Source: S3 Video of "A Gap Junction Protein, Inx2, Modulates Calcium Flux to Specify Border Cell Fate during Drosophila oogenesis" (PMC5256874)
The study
The authors ask whether and how Inx2 acts in the somatic follicle cells, the epithelial layer surrounding the germ line cells of each egg chamber, when some anterior follicle cells become border cells, a small migratory group. They use RNAi, mutant clones, antibody staining and live imaging of dissected egg chambers.

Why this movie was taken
It is the basic, untreated recording of calcium in follicle cells, without Inx2 knockdown. Genotype c306-Gal4; UAS-GCaMP6; c306-Gal4 is strongly expressed in anterior follicle cells. GCaMP6 (green) is a calcium sensor, brighter when free calcium rises. Left panel: green over the Nomarski (transmitted light) image; right panel: the same field, green alone. Confocal imaging, 63x oil objective; about 5 s between frames, printed clock 0.0 to 360.1 s. Scale bar 20 µm. The egg chamber's stage and orientation are not stated for this movie.

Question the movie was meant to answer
Do follicle cells show any free calcium signal, and if so, in which cells and how does it behave over time?

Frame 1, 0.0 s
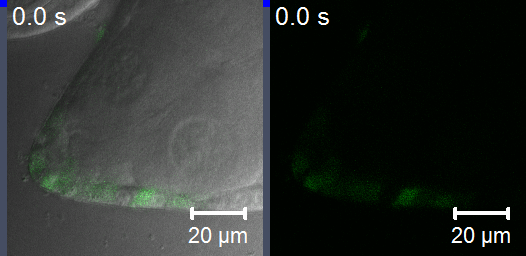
The follicle cells form a single-layered epithelium around the germ line, and here they cover the pointed end of an egg chamber. Two large round nuclei inside look like those of nurse cells, so this is probably the anterior end, where polar cells signal to nearby follicle cells and some become border cells. Follicle cells are joined by innexin gap junctions. In other epithelia, such junctions pass small molecules like IP3, and possibly calcium itself, so release from the endoplasmic reticulum in one cell can trigger release in its neighbours before pumps restore the low resting level. This untreated recording asks whether such activity exists here when Inx2 is intact.

At this moment the follicle cells differ in GCaMP6 signal. One cell along the flank is clearly brightest, a cell near the tip is moderately bright, and most others are dim, with a nearly dark gap just tipward of the brightest cell. The germ line is dark, as expected if c306-Gal4 drives the sensor only in somatic cells. The bright cell may have elevated calcium, or may simply carry more sensor, since c306 expression can vary between cells. One frame cannot separate these: a calcium rise should come and go within seconds to minutes, whereas expression differences should persist.

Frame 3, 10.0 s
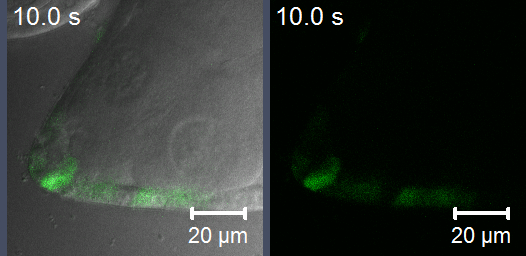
A follicle cell near the tip is raising its free calcium: its GCaMP6 signal climbs by 5 s and again by 10 s, making it the brightest cell, with the rise extending into its inward-facing part (possibly a second, overlapping cell). Sensor expression cannot change this fast, and the tissue outlines hold still, so focus drift is unlikely. A climb over several seconds would fit release from the endoplasmic reticulum, probably through IP3 receptors, though entry from outside is not excluded.

On the flank, the initially brightest cell stays about as bright as before, while its neighbour away from the tip gains roughly half again, mostly between 5 and 10 s. Because the flank cell does not visibly fire first, this gives no order of relay between them. The cells between tip and flank brighten only slightly, by about a quarter, so any link between the two active sites in this plane is weak so far. The dark gap stays dark, perhaps because that cell has little sensor.

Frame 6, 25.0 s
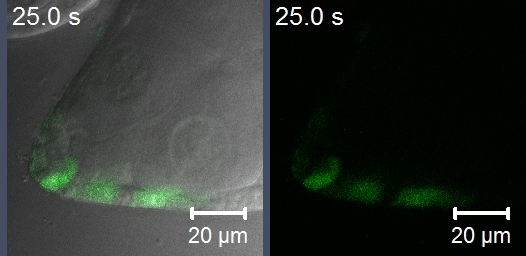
A follicle cell just beyond the flank cell fires: its GCaMP6 signal almost triples between 20 and 25 s, filling a slanted strip between the flank cell and the neighbour that brightened earlier. The flank cell itself gains only about a tenth. Until 20 s a steep, slanted step in brightness separated it from this strip, which suggests two cells rather than halves of one. A jump this fast reports calcium, probably store release, but the flank cell's own near-constant brightness could still be extra sensor or high resting calcium.

The cell between the tip and the dark gap, only slightly raised at 10 s, now rises more slowly, reaching over twice its starting signal by 25 s, while the tip cell stays high until 20 s and then loses about a quarter. Tip, intermediate cell and then flank would fit a signal relayed through gap junctions, which weakens my earlier impression that the two sites are barely linked. However, part of the flank was already active by 10 s, and the gap cell remains dark, so independent, repeating cells remain possible.

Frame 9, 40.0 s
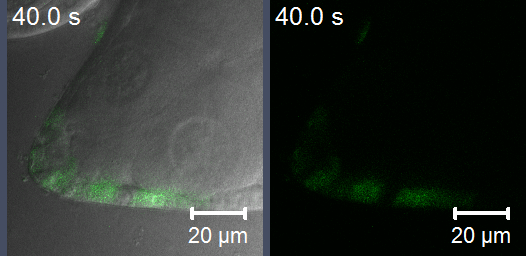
The tip follicle cell is now clearing its calcium: its GCaMP6 signal falls at each step from 25 to 40 s, to about a third of its peak. Having climbed within about 10 s, it takes longer to decline, so the transient lasts roughly half a minute. This is probably SERCA pumps refilling the endoplasmic reticulum, with some export across the plasma membrane. The intermediate cell stays high, strongest around 30-35 s, and the flank cell and the cell beyond it ease only slightly, so each cell keeps its own time course rather than the whole patch falling together.

Meanwhile, a thin follicle cell on the opposite flank, far from the tip, starts to raise its calcium between 35 and 40 s, doubling its signal. The cells between it and the tip show no matching rise, so this looks like a separate, locally started event, although a relay through cells outside this optical plane is possible. It weakens the idea that the tip drives all the activity, without excluding coupling between close neighbours.

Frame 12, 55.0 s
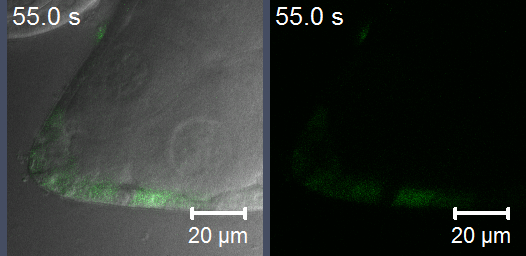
The active follicle cells are now mostly clearing calcium, each at its own rate. The intermediate cell, which rose after the tip cell, also falls after it: its GCaMP6 signal drops from 40 s to 55 s, fading towards the level of the cells around it. The tip cell sinks further. The cell that fired beyond the flank cell has lost about a third of its signal in 30 s and the flank cell about a fifth, and the two remain the brightest. Their slow decline could mean continued release or slower pumping, though a larger amount of sensor may exaggerate it.

The thin cell on the opposite flank keeps rising to a peak at 45 s, then loses much of its signal by 55 s, a sharper transient than the tip cell's. Its small volume might make calcium rise and clear faster. No neighbour in this plane follows it, so activity here need not spread. Opposite changes at the same moment also argue against bleaching as the main cause of the dimming.

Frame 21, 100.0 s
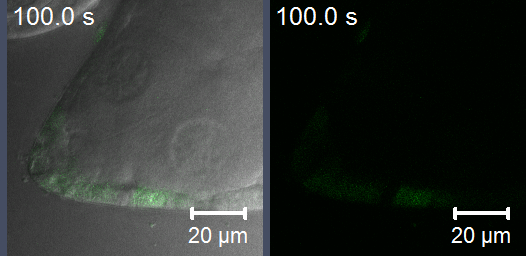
The follicle cells have entered a quiet spell: for about 45 s no cell in this plane fires a strong new calcium transient. The intermediate cell finishes clearing calcium, its GCaMP6 signal sinking to that of the dim cells around it by about 80 s, and the tip region stays low. Activity is therefore intermittent, with rests at least as long as many of the transients, perhaps while stores refill or until enough IP3 builds up again.

The flank cell and the cell beyond it fade slowly together, by about a fifth, and remain brightest throughout. They may carry more sensor, rest at higher calcium or still be clearing it slowly; only the cell beyond was seen to jump.

The thin cell on the opposite flank falls to its low level by about 75 s, then rises briefly at 95 s and begins to ease at 100 s. This is probably a second transient, though only about a seventh as large as its first, and no other cell changes with it.

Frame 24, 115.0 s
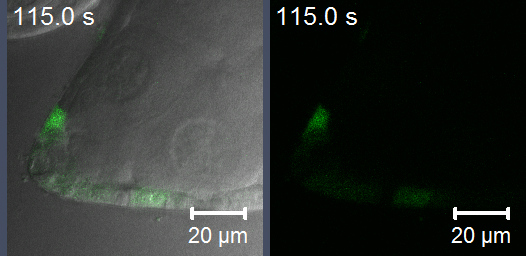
The quiet spell ends as a follicle cell beside the tip, on the opposite flank, raises its free calcium. Its GCaMP6 signal is as dim as its neighbours' at 105 s, jumps fivefold by 110 s to outshine the long-bright flank cell, and climbs a little more by 115 s. Rapid store release would fit, as before. A cell that looked nearly silent therefore carries ample sensor, so dimness here can simply mean low resting calcium.

By 115 s the rise also reaches tipward, into the rest of this cell or an adjoining one. That 5 s lag could be spread through gap junctions, or a wave crossing a single cell. On the side away from the tip the signal stops sharply, perhaps because the thin cells there have little sensor or do not respond.

The thin cell farther along returns to its low level by 110 s, ending a small transient of about 15 s. The flank cell and its neighbours also ease, so this firing is local.

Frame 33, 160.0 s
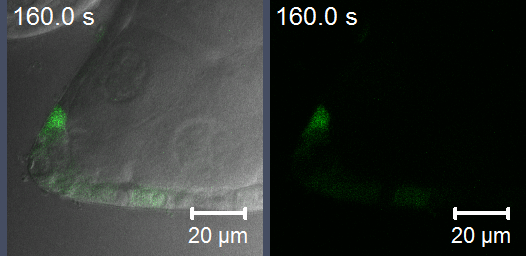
The follicle cell beside the tip holds its calcium high instead of clearing it. Its GCaMP6 signal, which took about 10 s to climb, stays near its 115 s level through 160 s, already outlasting the tip cell's half-minute transient. GCaMP6 itself releases calcium within seconds, so a plateau this long probably means that continued store release, perhaps with entry from outside, is balancing the pumps. Brief dips between frames could be missed, and a nearly saturated sensor would hide small changes.

The tipward part of the signal stays raised but weaker, reaching slightly nearer the tip around 140-145 s and easing by 160 s. The tip cell and the thin cells on the other side show no clear transient, so even prolonged high calcium in one cell does not set off a wave here. Gap junction coupling may be limited, or these neighbours may be below threshold or refractory.

The flank cell and the cell beyond it fade slowly without firing; some bleaching may contribute.

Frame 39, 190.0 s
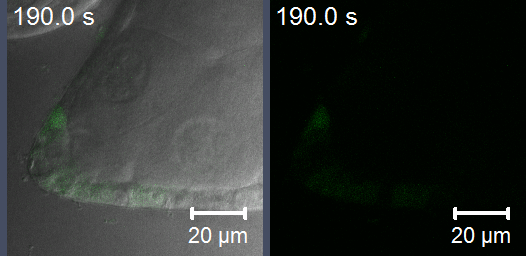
The follicle cell beside the tip is finally clearing its calcium after a plateau of about 50 s. Its GCaMP6 signal is still near plateau at 165 s, then declines gradually to 190 s, and the weaker tipward part eases with it. The cell remains brighter than before it fired, so recovery is incomplete. Store release or calcium entry has probably waned, letting the pumps win slowly. A sensor near saturation could have hidden the start of this fall.

The flank cell also keeps fading, and is now barely brighter than the intermediate and tip cells, which stay roughly steady. Bleaching alone should dim them all in proportion, so much of the flank cell's standing brightness was probably slowly declining calcium rather than extra sensor, although a slow focus drift could contribute.

No neighbour fires as the plateau ends, so even this long event triggers no visible spread through the layer in this plane.

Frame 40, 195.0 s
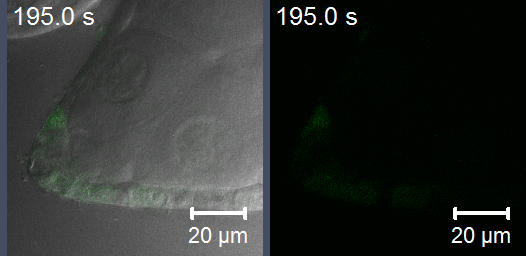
The follicle cells stay in a declining phase, and no cell in this plane starts a new calcium transient. The cell beside the tip continues to clear calcium slowly. Its GCaMP6 signal slips a little further but remains the strongest in the layer, so pumping probably still only slightly outpaces any remaining release or entry. This small step continues the decline of the previous 30 s.

The tip, intermediate and flank cells keep similar low signals, and the thin cell on the opposite flank stays faint. Five seconds was enough for a visible jump when the cell beyond the flank cell and the cell beside the tip fired earlier, so the lack of one here suggests that these cells are resting or recovering. It does not tell us whether they are refractory or simply unstimulated.

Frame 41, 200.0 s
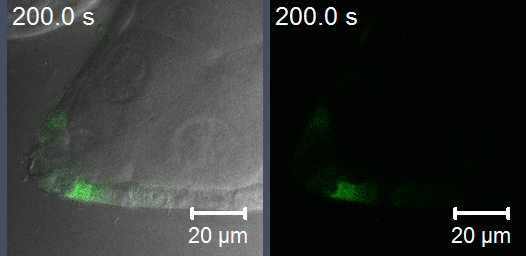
A follicle cell between the tip and the intermediate cell fires a strong calcium transient. Its GCaMP6 signal jumps more than fivefold within 5 s, from the dim level of its neighbours to the brightest in the layer. A rise this sudden fits rapid store release. This cell brightened only weakly in the first minute, when its gapward neighbour was the active one, so a quiet cell can hold well-filled stores.

That gapward neighbour, the intermediate cell, is now rising too, as a gradient: strongest at the shared border and fading to its resting level toward the gap. This looks like a signal entering from the firing cell, as expected if IP3 or calcium passes through gap junctions, although a wave not yet finished within one long cell would look similar. The gap cell stays dark, and the flank cell beyond it does not rise.

The cell beside the tip, on the other side, keeps clearing calcium. With no clear rise at the tip between them, this firing is probably locally started rather than relayed from it.

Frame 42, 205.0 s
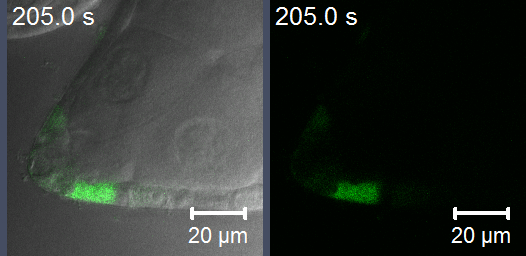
Calcium spreads outward from the first cell in both directions. At 200 s the gapward cell was raised mainly at its border with that cell; by 205 s it is as bright as its neighbour along its whole length. On the other side, the tip cell gains about a third and a thin rim along the outer edge of the tip about a half, both still far dimmer than the two firing cells. The germ line at similar distances does not change, so this is not light scattered from them.

The rise crossed about 9 µm of the gapward cell in roughly 5 s, near 2 µm per second. Slow waves are known from Drosophila wing discs, where Inx2-dependent calcium waves advance at under 1 µm per second (PMC4980486). The outward order therefore fits IP3 or calcium passing through gap junctions and triggering release next door, strongly in one neighbour and only weakly in the others. A slow wave in one long cell, or a shared trigger with different delays, remains possible.

The rise stops abruptly at the gap cell, and the flank cell beyond shows no clear rise. The gap cell may lack sensor, so a silent relay through it cannot be excluded.

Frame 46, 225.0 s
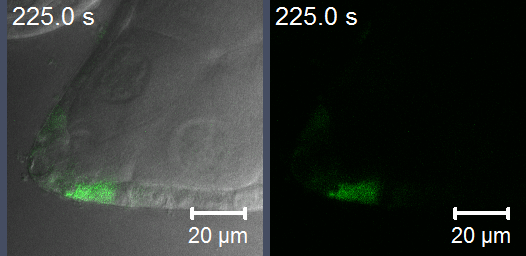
The weak spread round the tip goes one step farther and then dies out. A small spot on the outer rim across the tip, hardly changed at 205 s, brightens by 210 s, while the tip cell and the rest of the rim peak around 210-215 s; all are nearly back by 225 s. The order of first cell, adjoining tip and rim, then distant spot, at about 5 s steps, fits a relay that weakens with distance, perhaps because too little IP3 arrives to trigger full release. The rim may be a thin basal part of a neighbouring cell, so how many cells take part is uncertain.

The two follicle cells (or one long cell) between the tip and the dark gap begin to clear their calcium slowly. By 225 s the gapward part has lost about a third of its GCaMP6 signal and the tipward part about a fifth, so the part that fired later recovers first. A rapid rise followed by so gradual a fall fits a burst of store release, then pumping probably opposed by continuing release or entry. A tapered outer end of the tipward part stays bright with it.

The gap cell stays dark and the flank cell beyond it keeps fading, so a relay across the gap now looks unlikely for this event, though the signal may have stayed below threshold there.

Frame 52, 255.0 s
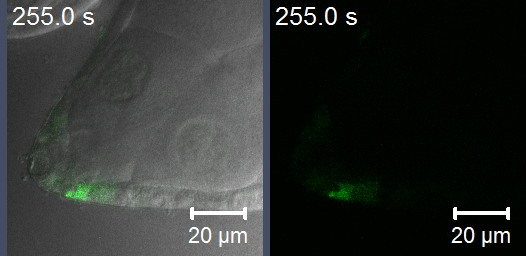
The two active follicle cells are clearing calcium at different rates. The gapward cell leads: its GCaMP6 signal falls steadily from about 235 s and by 255 s is well below that of the tipward cell, which dims much less. The border between them, hard to see at 225 s, is now a sharp step. Free calcium diffusing within one cytoplasm should not hold such a step for 10 s or more, so I now favour two cells over one long cell, and a relay between them at 200-205 s becomes more likely. If gap junctions do connect them, they are not evening out calcium; a brief pulse of IP3 could start the second cell, after which each cell's own release and pumping would set its recovery. The tapered outer end stays bright with the tipward cell, so it probably belongs to it and is poor evidence of further spread.

The cell beside the tip keeps fading toward its neighbours' level, and no other cell clearly fires.

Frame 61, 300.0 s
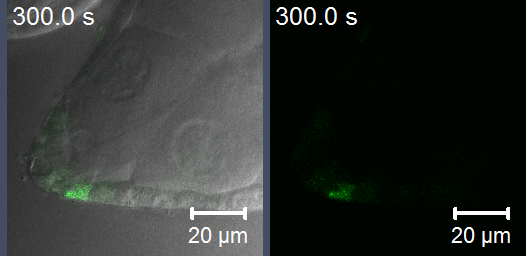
The tipward of the two active follicle cells keeps its calcium high while its gapward partner clears almost all of its load. The gapward cell's GCaMP6 signal falls mainly by about 270 s, then eases to near its level before firing by 300 s. The tipward cell eases only slightly and is still the brightest in the layer 100 s after firing, longer than the earlier 50 s plateau beside the tip. Its pumps are probably still opposed by continued release or entry. The sharp border persists throughout, strengthening the two-cell reading: any coupling between them is too weak to even out calcium.

The thin cell on the opposite flank brightens from 265 s to a small peak at 270 s and is back near its previous level by 280 s. This is probably its third transient and about as small and brief as the one at 95 s, almost four minutes after its first, large one. No neighbour in this plane follows it, so this cell again seems to fire on its own. The flank cell and the cell beside the tip stay low.

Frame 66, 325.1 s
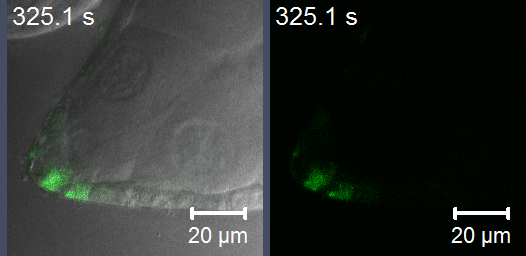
The tip follicle cell fires again, probably the same cell that rose in the first 10 s, so it can repeat after about five minutes. Its GCaMP6 signal stays dim through 315 s, lifts by about half at 320 s and jumps by 325 s to become one of the two brightest cells in the layer; its inward-facing part joins only weakly, less than in the first firing. A small early lift followed by a surge would fit IP3 receptor release that accelerates as calcium promotes further release.

The rim along the outer edge of the tip lifts with the tip cell at 320 s, and the small spot across the tip follows by 325 s, when the signal there has more than tripled. This is the same order as at 205-210 s, which supports a weak relay round the tip, although the parts could belong to one thin cell.

The neighbouring tipward active cell has stayed high for about 125 s and barely changes now. If it triggered the tip cell, the delay was far longer than the 5 s steps seen at 200-210 s, so direct calcium spread is unlikely. A later IP3 pulse through gap junctions, or independent firing, remains possible. The gapward and flank cells do not join in.

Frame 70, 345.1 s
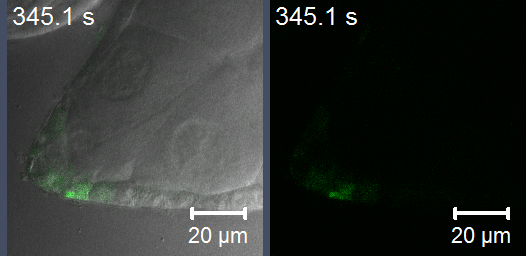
The tip follicle cell clears its second calcium rise much faster than its first. Its GCaMP6 signal drops sharply between 325 and 330 s, then fades more slowly and by 345 s is levelling off about a third to a half above its level before firing, whereas the first transient stayed high for about 15 s before falling. The same cell, if it is the same, can therefore make transients of different lengths, perhaps because this IP3 pulse was smaller or the stores held less.

So rapid a fall shows that neither the sensor nor the pumps here are inherently slow. The tipward active cell, still high about 145 s after firing, therefore probably has sustained release or entry, although its own pumps could be weaker.

The small spot across the tip stays bright until about 335 s and fades by 345 s, outlasting the tip cell's peak. As at 210 s, it never grows into a full cell response, so any relay round the tip is weak. The gapward cell stays near rest.

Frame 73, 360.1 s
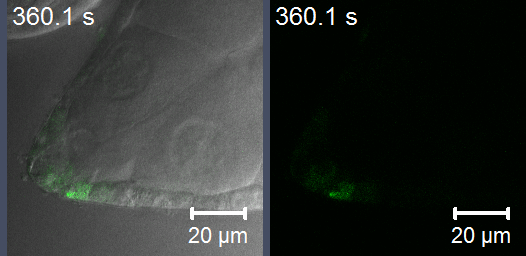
The follicle cells end the recording without firing again. The tip cell settles a little above its level before its brief second transient. The tipward active cell eases only a little and remains the brightest, about 160 s after firing, with its border to the resting gapward cell still sharp. Continued release or entry probably still opposes its pumps, although extra sensor could exaggerate its brightness.

Over six minutes, then, some follicle cells near this end do show free calcium signals. They fire intermittently and mostly out of step, in transients lasting from about 10 s to more than 2.5 minutes, and at least one cell fires repeatedly. The spread at 200-210 s, from one cell strongly into its gapward neighbour and weakly round the tip, is the best evidence of relay, supported by the similar order round the tip at 320-325 s. This untreated movie cannot show whether Inx2 is needed; that requires comparison with knockdown.

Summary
Follicle cells release calcium into the cytoplasm, probably from the endoplasmic reticulum, and pumps then clear it. In this egg chamber, individual cells near the pointed, probably anterior, end do this intermittently and mostly out of step. The tip cell fires by 10 s and recovers over about half a minute. A cell just beyond the flank cell fires at 20-25 s, then fades slowly with it. The intermediate cell peaks around 30-35 s, and a thin cell on the opposite flank at 45 s, with small repeats at 95 and 270 s. A cell beside the tip fires at 110 s, stays high for about 50 s and then clears slowly. At 200 s a cell between tip and intermediate cell fires; within 5 s the intermediate (gapward) cell is fully raised and the tip and its outer rim weakly raised, and by 210 s a spot across the tip follows. The gapward cell largely recovers by 270 s, while the first cell is still raised at 360.1 s. The tip cell fires again at 320-325 s, briefly, again followed by rim and spot. Spread is local; no wave crosses the dark gap or the whole layer in this plane.

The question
The movie clearly answers that follicle cells show free calcium signals: GCaMP6 jumps within 5-10 s and falls again, which changes in sensor amount cannot explain (0-55, 105-115, 195-225 and 315-345 s). It shows signals in several cells around the pointed end and one thin cell farther along, while the germ line stays dark, probably because it lacks sensor. Over time, the signals are intermittent, last from about 10 s to more than 2.5 minutes, and sometimes recur. "Which cells" is answered only partly: polar or border cells are not marked, c306 expression may be uneven, and one optical plane is seen. The outward order at 200-210 s makes spread between neighbours likely, though weak and short-range; it does not prove a gap junction route. A later study describes the earlier finding as calcium starting in a random subset of follicle cells and spreading to neighbours, sensitive to Inx2 (PMC8330916). Inx2's role is untested here. In the companion knockdown recording, one cell near the tip still jumps once, at about 190 s, without its neighbour following, but one chamber of each cannot settle this.

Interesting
1. One cell fires, its two sides follow within 5 s and a farther spot by 10 s, yet the strongly firing pair later keeps a sharp calcium border (200-360.1 s). Gap junctions might pass a brief trigger, such as IP3, without evening out calcium. Confidence is moderate, from one strong event and one weaker echo at 320-325 s. Membrane labelling, faster imaging and uncaging IP3 in one cell, with and without Inx2, would test it.

2. Transients differ greatly in length, even in what is probably the same tip cell (first versus 325 s). Sustained highs could mean continued release or calcium entry. The difference is clear, its cause unknown. Removing external calcium, or knocking down the IP3 receptor or the store-entry proteins Stim and Orai, would separate these sources.

3. Some cells seem to fire alone, such as the thin cell and the cell beside the tip. Their trigger could be out of plane or in the unlabelled germ line: in other egg chambers, calcium rises in nurse cells often accompany rises in adjacent follicle cells (PMC8330916). Confidence is low. Sensor in both tissues and z-stacks would test it.

4. The flank cell starts brightest but is nearly dark by 255 s without clearly firing, as if its calcium were slowly falling. Dissection might have raised it. Confidence is low, since bleaching and slow focus drift could contribute. A calcium-insensitive reference fluorophore and longer recordings would help, and would also show whether the gap cell lacks sensor.

